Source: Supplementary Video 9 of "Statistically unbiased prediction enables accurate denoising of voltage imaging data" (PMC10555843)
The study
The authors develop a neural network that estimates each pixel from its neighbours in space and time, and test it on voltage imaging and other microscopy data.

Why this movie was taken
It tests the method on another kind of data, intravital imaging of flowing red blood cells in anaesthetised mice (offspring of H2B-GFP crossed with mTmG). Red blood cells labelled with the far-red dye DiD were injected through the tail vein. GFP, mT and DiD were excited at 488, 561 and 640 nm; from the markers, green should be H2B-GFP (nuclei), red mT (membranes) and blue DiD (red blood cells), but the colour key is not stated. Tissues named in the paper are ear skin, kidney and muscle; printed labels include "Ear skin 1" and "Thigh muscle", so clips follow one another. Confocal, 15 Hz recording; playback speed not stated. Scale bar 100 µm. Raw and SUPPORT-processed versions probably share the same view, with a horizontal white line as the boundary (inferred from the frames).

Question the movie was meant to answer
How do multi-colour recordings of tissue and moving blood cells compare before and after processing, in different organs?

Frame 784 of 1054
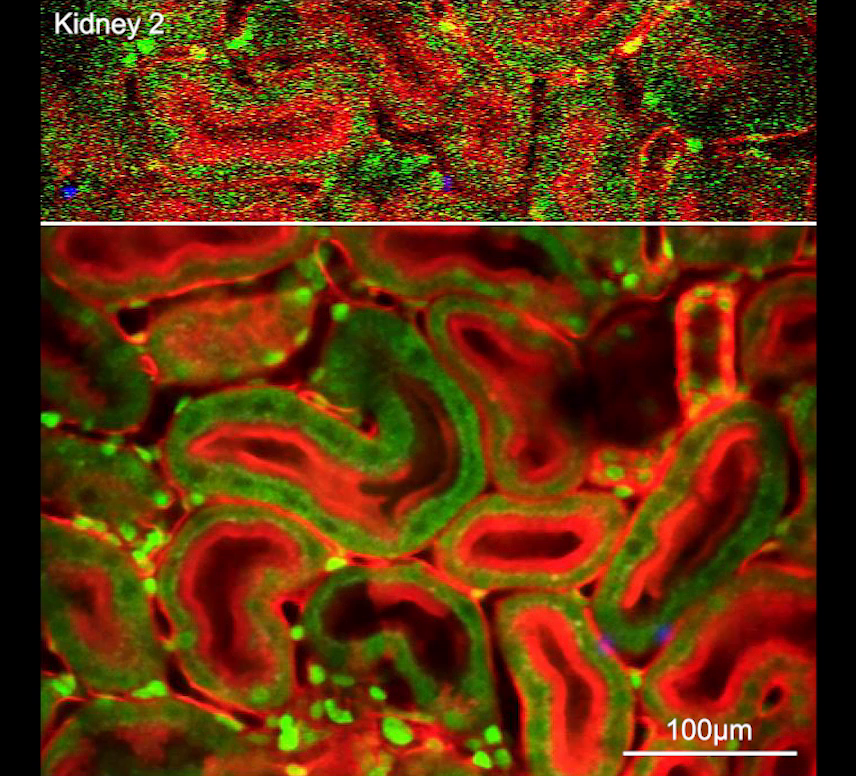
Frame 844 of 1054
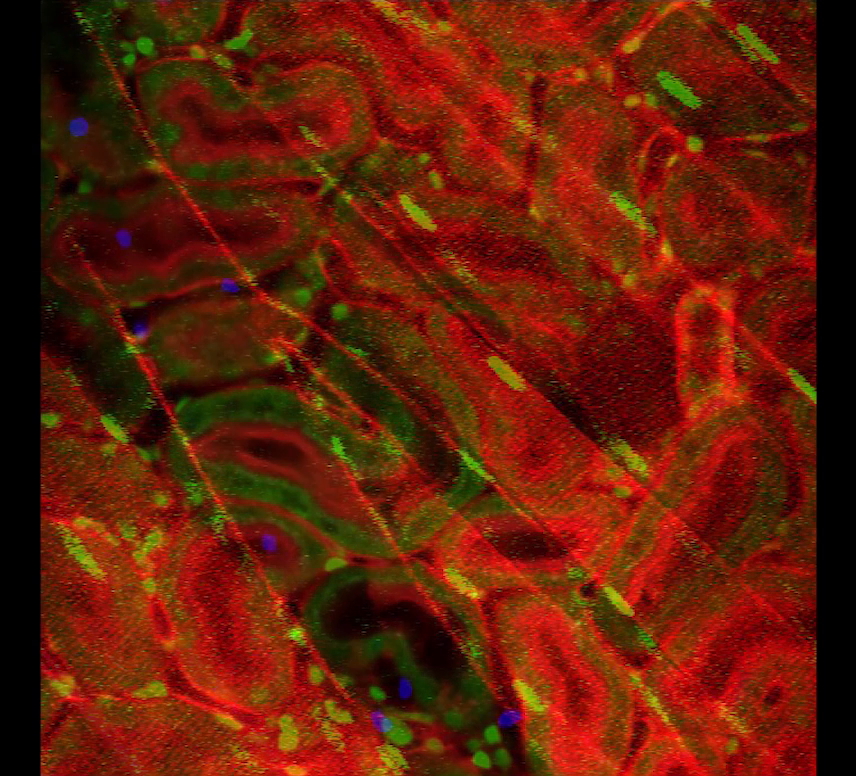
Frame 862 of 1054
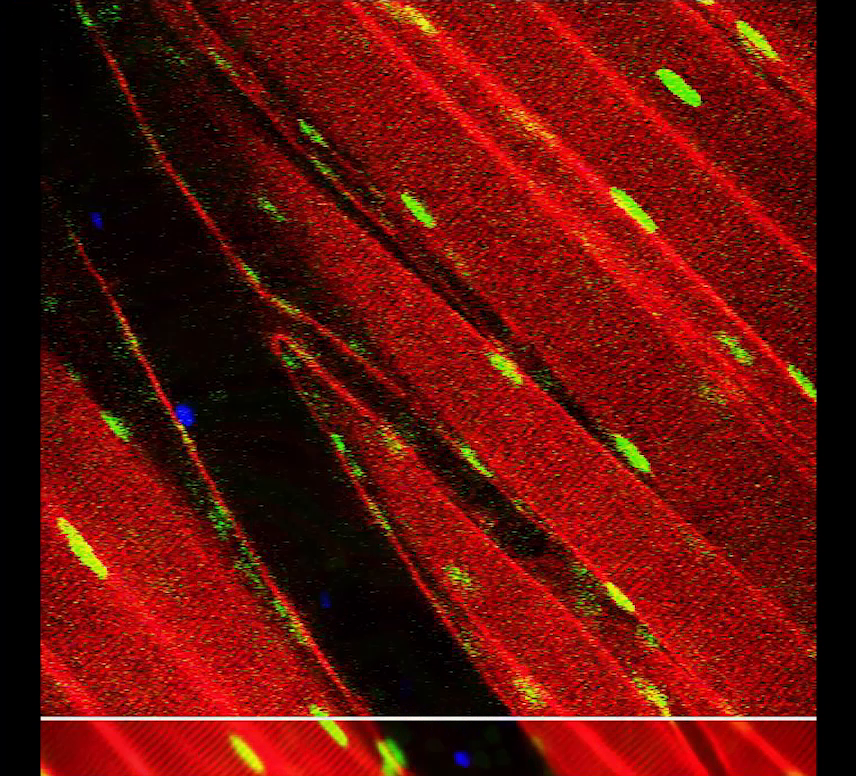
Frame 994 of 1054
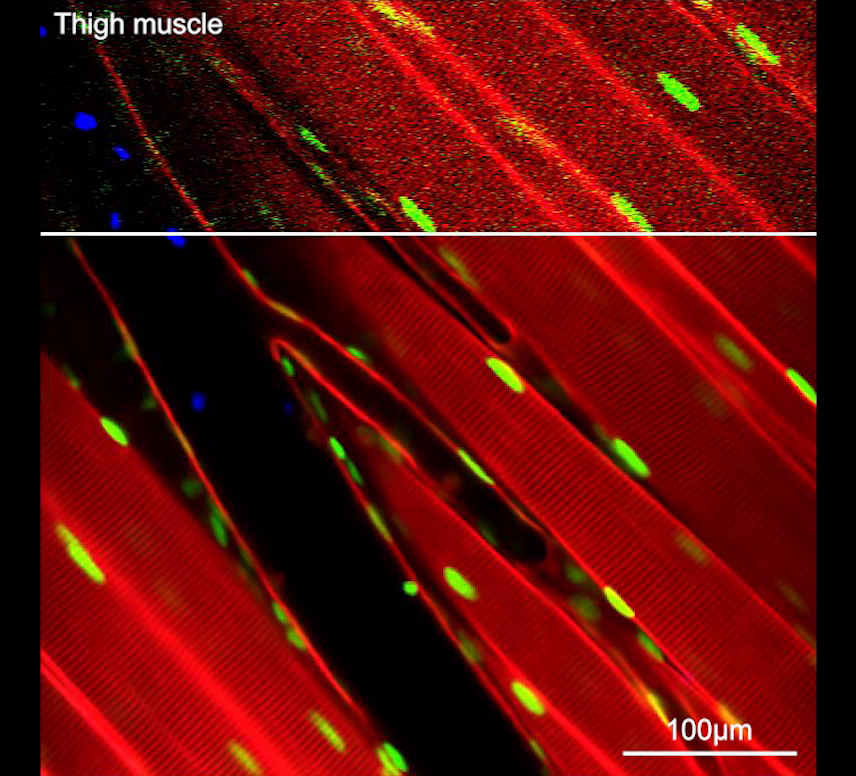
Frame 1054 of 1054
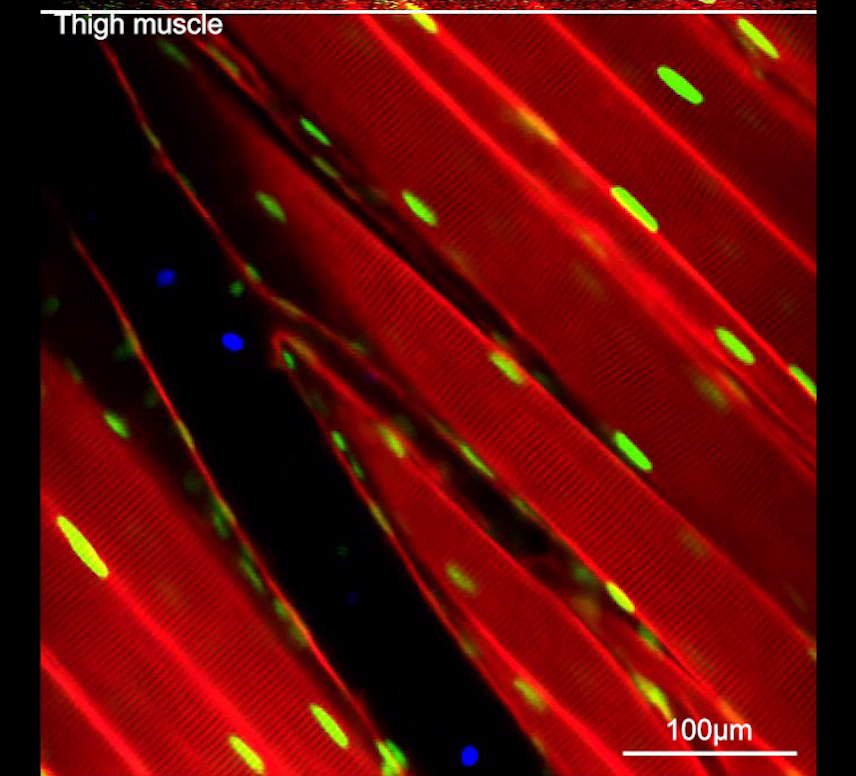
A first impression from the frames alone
A round nucleated cell creeps, releases, pauses at the confluence and leaves, all inside a probable venule. Frames: a round, bright H2B-GFP nucleus without DiD sits on the luminal side of the wall (clear at 993), unlike the flat wall nuclei. The notes track it from about 30 µm/s to about 0.4 mm/s, through a pause of about 1.6 s at the fork tip, then off downstream, while red cells pass on both sides. Established: leukocytes roll and briefly arrest in venules, and flow is slow where two streams join. Inference: this may be selectin-type stop-and-go, or a purely hydrodynamic pause at a near-stagnation point. Telling these apart would show whether venular confluences act as capture sites in resting muscle.

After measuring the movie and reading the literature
White blood cell rolls, stops briefly, moves on
In a small vein of surgically exposed mouse thigh muscle, one nucleated blood cell, probably a white blood cell, creeps along the wall, speeds up to nearly red-cell speed, stays for about 1.5 seconds where two veins join, and then drifts away.

Three tests that the strong claim needs cannot be run here: adhesion blockade, a leukocyte marker, and other forks. What follows rests on one cell, one stop and one fork.

The last clip shows a wide vessel in exposed thigh muscle joined by a narrow limb. Red cells in both limbs merge beyond the fork, so it is a confluence and the vessel is a venule. From frame 975 a round nucleus, bright in H2B-GFP and without DiD, enters at the lower edge against the wall.

The clip repeats some frames and skips others. After an inferred correction, the nucleus creeps at 36-202 µm/s, then travels at mostly 0.27-0.45 mm/s, near the 0.36-0.50 mm/s of red cells along that wall. It slows to about 0.2 mm/s and at frame 1007 stops at the fork tip. It stays about 1.5 s, moving about 2 µm. It dims and partly recovers while a neighbouring wall nucleus keeps its brightness, and its signal never reaches the empty-spot level. It leaves at 60-174 µm/s. The observation is confirmed.

Adhesion or slow flow? The proposed refutation was red cells pausing at the same spot. None of the 5 that came within 10 µm did. On the same wall, a second cell with membrane signal and weak nuclear signal settles to 6-11 µm/s while a red cell passes over it at about 0.37 mm/s, so slow rolling occurs in this segment. Against adhesion: red cells also slow near the fork, some to 0.24-0.37 mm/s; the stop is exactly at the tip; and the nucleus was out of focus during the closest pass. I put transient adhesion at about 75% and a purely hydrodynamic pause at about 20%.

Departure coincides with a tissue movement, probably a breath. Such movements recur about every 1.8 s, so overlap by chance is roughly one in four; I make no claim for breathing.

The claim that confluences are capture sites in resting muscle is not supported. The muscle was exposed through a 10 mm incision, and surgery alone induces P-selectin rolling (PMC4396399). By the 30 s criterion used in quadriceps this is a pause in rolling (PMC4010495). A Kidney 2 nucleus also creeps and leaves, with no fork identified.

The source paper does not mention the event; Supplementary Fig. 57 shows the field as a still. Junction-related adhesion and shear are already simulated. This is a clear single example of known behaviour.

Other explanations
1) Purely hydrodynamic pause near a stagnation point, about 20%. For: exact position at the tip, slow departure (16-174 µm/s), measured slowing of red cells at the fork, arrival and departure each beside a tissue movement. Against: 0 of 5 red cells within 10 µm paused; the cell held to about 2 µm for 1.5 s. Not excluded, because no red cell clearly sampled the last 4 µm from the wall in the same plane.
2) Two cells, or a wall nucleus changing focus, about 4%. Against: empty spot before and after, continuous approach and departure, unbroken residual signal. The faint stretch 1033-1039 is the weak link.
3) Denoising ghost or repeated frames, about 1%. Against: duplicates are mapped and affect one kept step in twelve; red cells leave no standing trace there.
4) A circulating nucleated cell that is not a leukocyte: possible, not testable, and it leaves the motion unchanged.

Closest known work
Nearest: PMC4396399 (opened). Surgical exposure of mouse cremaster causes marked P-selectin-dependent leukocyte rolling in venules. Same: exposed muscle venule, rolling without added stimulus. Differs: many cells, antibody blockade, no fork. What is left as new is only one filmed sequence: creep, near-flow speed, 1.5 s stop at a confluence tip, departure.
PMC4010495 (opened): mouse quadriceps venules; rolling means slower than red cells and adherent means at least 30 s stationary, so this stop counts as a pause in rolling. Differs: exercise, no confluence.
PMC6503071 (opened): simulated wall shear; lowest near the apex of a diverging bifurcation, where red cells may linger (in small vessels). Cites Kim and Sarelius 2003 on shear gradients near venular convergences (not opened). Differs: simulation.
PMC7928530 (opened): simulated tumour cells adhere more at microvascular bifurcations. Differs: tumour cells, simulation.
PMC6008471 (opened): leukocyte adhesion peaks after venule-like expansions in vitro; stagnation points avoided by design.

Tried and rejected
Rejected: wall nucleus refocusing; duplicate frames imitating a pause; in-plane tissue drift, 0.3 px or less during 1011-1045. Alternating 35 and 100 px steps are skipped source frames, since red cells jump in the same steps, not stop-and-go. Breath-triggered release was tested against breath timing and is not better than a plausible coincidence. Ear skin 1 hit at 183 is a single-frame nucleus in the stream, not a roller. The first all-clip scan gave no output and was replaced by a check, which recovers the known cell. An automatic peak picker caught the neighbouring wall nucleus, so seeded tracking was used.

